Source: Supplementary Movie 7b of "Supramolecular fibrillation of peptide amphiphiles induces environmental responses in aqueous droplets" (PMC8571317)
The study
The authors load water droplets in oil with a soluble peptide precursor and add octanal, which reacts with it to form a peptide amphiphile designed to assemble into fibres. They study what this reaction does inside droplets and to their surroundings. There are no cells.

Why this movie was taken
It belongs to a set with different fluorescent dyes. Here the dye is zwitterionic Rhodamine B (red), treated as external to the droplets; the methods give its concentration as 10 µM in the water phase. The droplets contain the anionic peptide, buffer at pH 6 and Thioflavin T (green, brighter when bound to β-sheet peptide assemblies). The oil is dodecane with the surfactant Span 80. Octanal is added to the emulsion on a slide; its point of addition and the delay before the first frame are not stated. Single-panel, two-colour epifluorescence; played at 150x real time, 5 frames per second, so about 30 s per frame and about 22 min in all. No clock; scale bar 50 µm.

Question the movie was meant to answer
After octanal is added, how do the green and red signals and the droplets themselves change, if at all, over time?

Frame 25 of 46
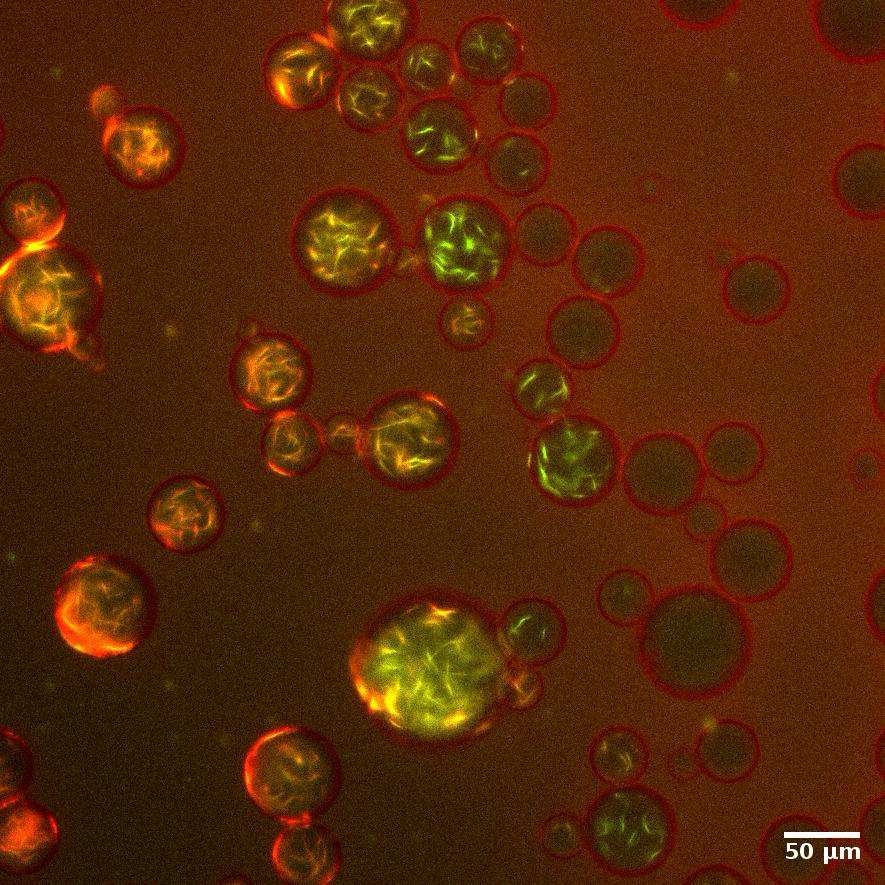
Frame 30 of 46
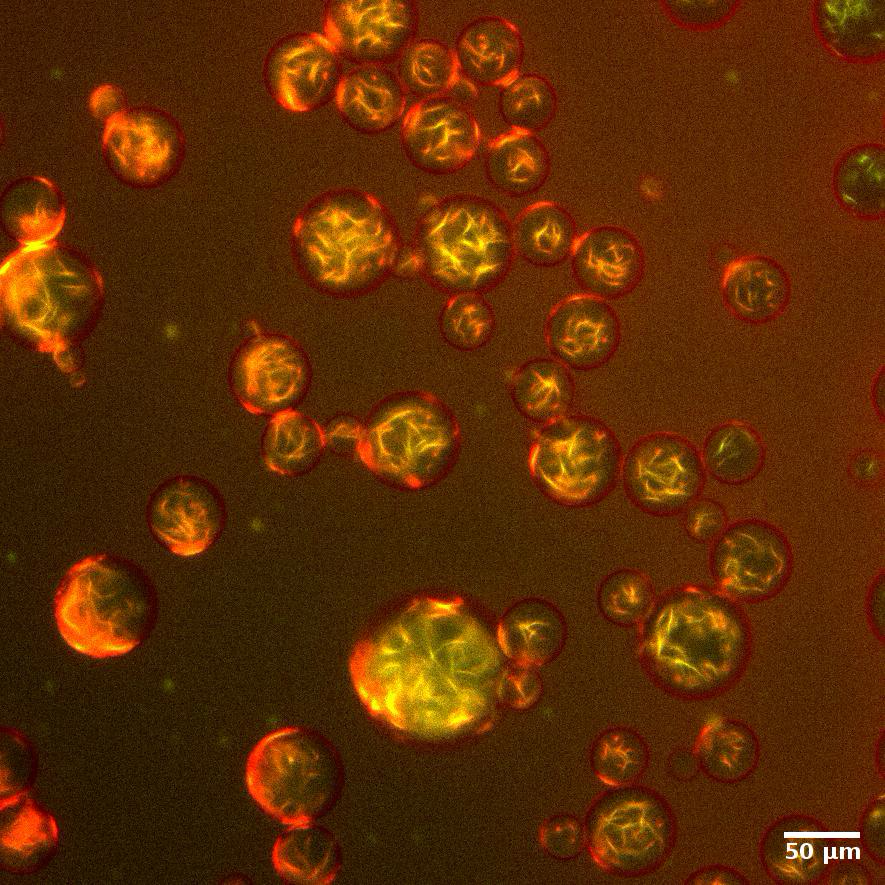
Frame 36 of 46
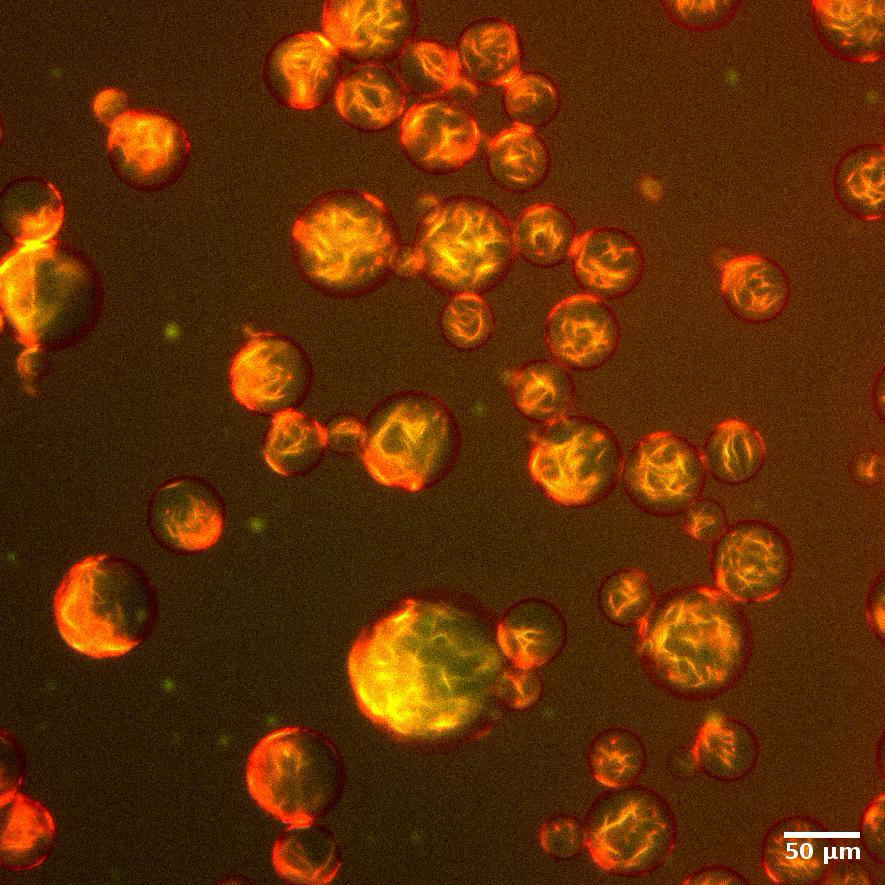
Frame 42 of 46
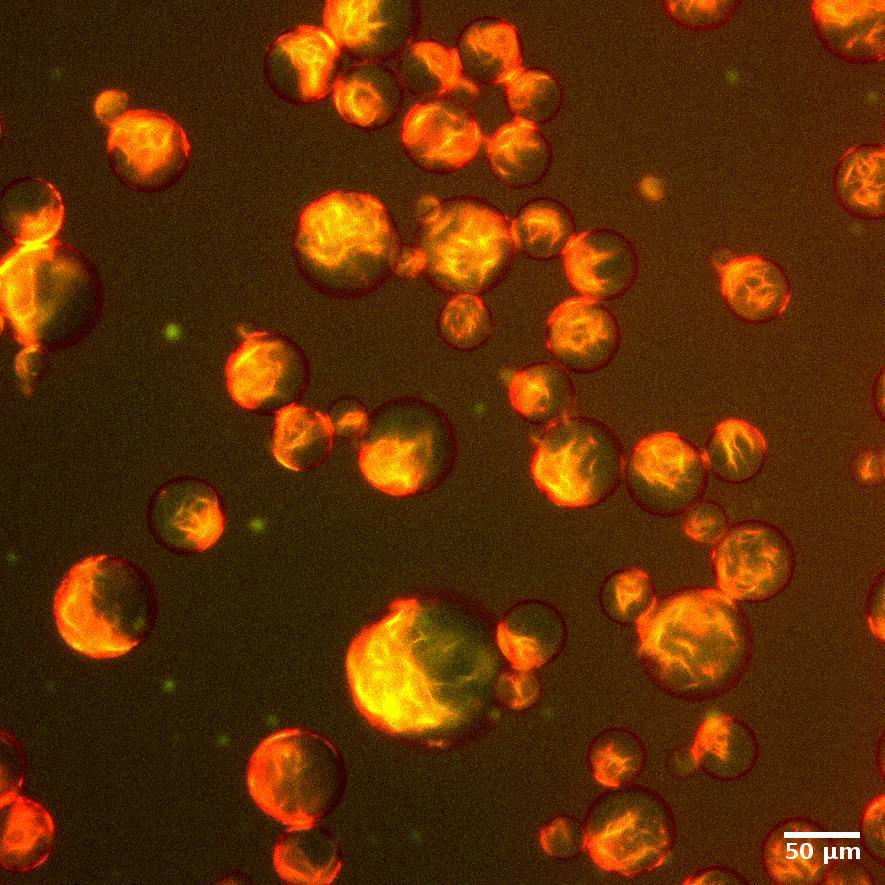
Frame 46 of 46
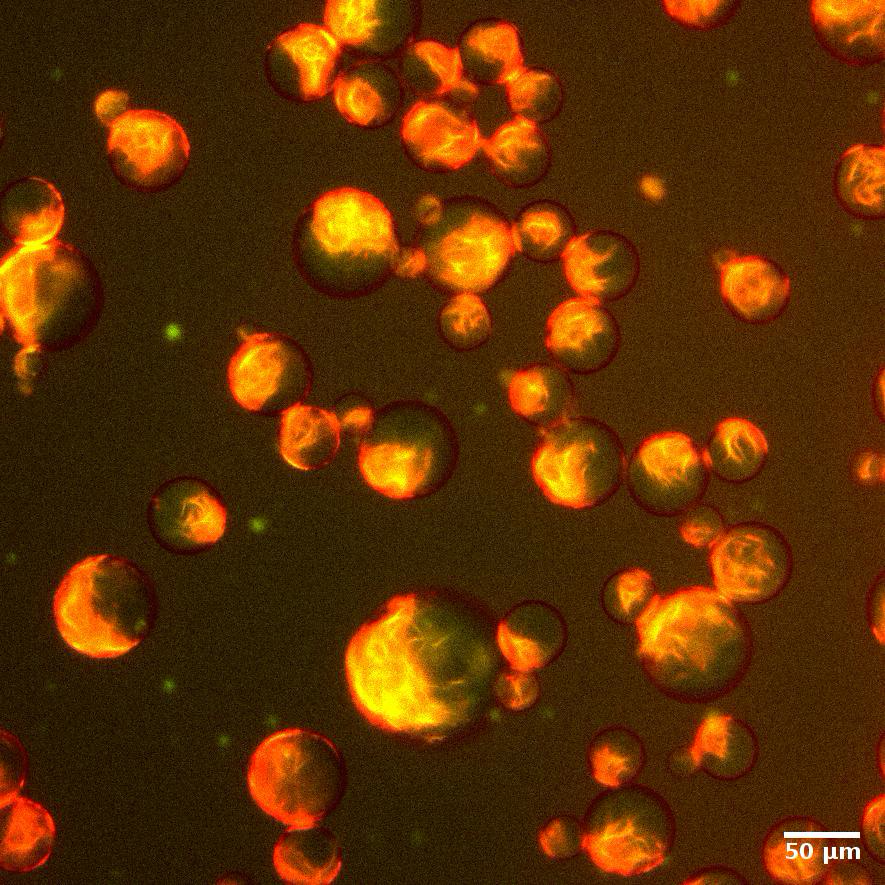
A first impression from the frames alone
After a long quiet interval, fibre networks give way abruptly and collapse into a dense mass on one side. Seen: the left member of the pair fills with fibres by about frames 22-24 and stays an almost unchanged, space-filling network until about frame 40. It then clears over a third of its visible area by about frame 43, and the remaining mass looks brighter. Its partner assembles 1-2 frames later and collapses later (about 43-46), toward a different side. The chain-end droplet clears over about frames 37-42. Early reactors turn lopsided about 14-15 frames after assembly, these roughly 16-20 frames after. Inference: a slow build-up (bundling, continued amphiphile supply, charge or pH change) followed by detachment from part of the interface, a yield or syneresis event rather than smooth shrinkage. Known: fibrous gels can expel solvent as they bundle; poroelastic contraction without motors is plausible.

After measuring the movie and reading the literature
Peptide fibre networks turn one-sided after delay
In 22 of 27 water droplets measured in one movie, a newly formed peptide fibre network became markedly more one-sided about 5 to 11 minutes after it appeared; whether the network truly shrank or merely moved to one side could not be settled.

What would settle the mechanism is missing: no depth, no tracer in the water, no network volume. These cannot be had from this movie, and the one motion test available is divided.

What is seen is a delay. In 22 of 27 droplets measured, the fibre network became markedly more one-sided 10-23 frames (about 5-11 min) after the fibres appeared, median 15 frames. The rise took five frames or fewer in 17 of those 22 and longer in five, with late events cut off by the end of the movie.

The striking version, frozen then abrupt, holds clearly for one of the three droplets the first reader named. The left member of the pair keeps its texture over frames 28-36, begins to stir, and is displaced mainly in frames 42-44. Even there ThT signal nearly doubles during the wait. Its partner turns to another side without a break in texture. The chain-end droplet was never frozen; it clears gradually over about ten frames with one jump. Later assemblers do not wait longer, and the apparent link with size disappears in early assemblers.

Syneresis of an unevenly anchored gel is the best guess, at about even odds. The chain-end droplet converges in six of seven frames, in the sense a synthetic shrink gives; the left droplet's main step is mostly displacement; the partner shows no consistent convergence. One droplet in Movie 6b leaves fibre bits on the rim it vacates. Rim patches partly predict the side, but the test was post hoc and the headline pair disobey it. Cortical relocation, rotation and settling in depth remain open. Expulsion of water, force build-up and a yield threshold are untested.

One-sided masses appear in all four other time-lapses opened, but the long wait only in 6b. In Movie 2, four of seven droplets became one-sided within about 2.5 min and three did not. The no-octanal control was not opened.

The paper reports core-to-cortex movement with bundling, and its Supplementary Fig. 8 prints lopsided droplets from this movie without remark. Supplementary Figs 9-12 were not viewed as images. Bulk gel syneresis and attachment-driven polarity of actomyosin in droplets are known. What is left is a timing result for a motor-free network: a new case of a known kind, of modest interest.

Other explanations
1. The authors' core-to-cortex relocation, ending as a patch (25 %). For: Fig. 2e-f, SI Fig. 5, confocal Movie 4 rings. Against: their edge rise starts about 1 min after fibrillation, on most of the rim; but Movie 2 shows one-sidedness within 2.5 min in 4 of 7 droplets, so it may be one process at different speeds.
2. Rotation, sliding or settling of a network of constant volume (18 %). For: projection imaging; A's main step and C's jump at 39 are mostly displacement; B does not converge. Against: in-plane directions are spread (resultant 0.17, 22 droplets), which argues against a common in-plane drift or tilt; C converges. Settling in depth or independent rotations are not excluded.
3. Pull by neighbouring droplets or contacts (5 %). For: many touch; the paper reports fibres gathering at contacts. Against: nearest-neighbour direction predicts weakly (mean cos 0.22, p 0.12, 3 of 10 within 45 deg).
4. Focus, bleaching or saturation artefact (2 %). Against: green is nearly unsaturated, and neighbouring droplets change at different times and directions.

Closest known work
Nearest for sidedness, PMC7173961 (passages opened): contracting actomyosin in water-in-oil droplets turns from symmetric to polar at variable times through transient boundary attachment. Differs: motors, turnover, and small droplets are the polar ones.
Nearest for mechanism, PMC9299832 (passages opened): bulk supramolecular hydrogel ages and expels about 58 % of its water by 18 h through fibre-fibre interaction. Differs: bulk, hours, no wall or side.
PMC8571317 (source, opened): same movie; cortical relocation, not delay or side.
Abstract only: PMC11322001 (peptide-DNA filaments at cortex or lumen of droplets), PMC10940629 (motor-free contraction of DNA nanotube rings), PMC10933735 (model of delayed gel failure).
Left as new: only the timing (10-23 frames, 22 of 27 droplets) of one-sidedness in a motor-free peptide network in droplets; contraction itself is unproven.

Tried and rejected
Delay set by size: rho 0.47, p 0.03 over 22 droplets, but 0.12, p 0.72 in 12 early assemblers. Early/late classes: not found. Common direction: resultant 0.17. Sudden texture break as the general rule: 1 of 3 droplets clearly (A), a single jump in C, none in B. Circle refit at frame 46 failed, so frame-21 circles were kept; drift can inflate polarity in small droplets. Red intensity as density: saturated. Movie 2: 3 of 7 droplets did not become strongly one-sided.

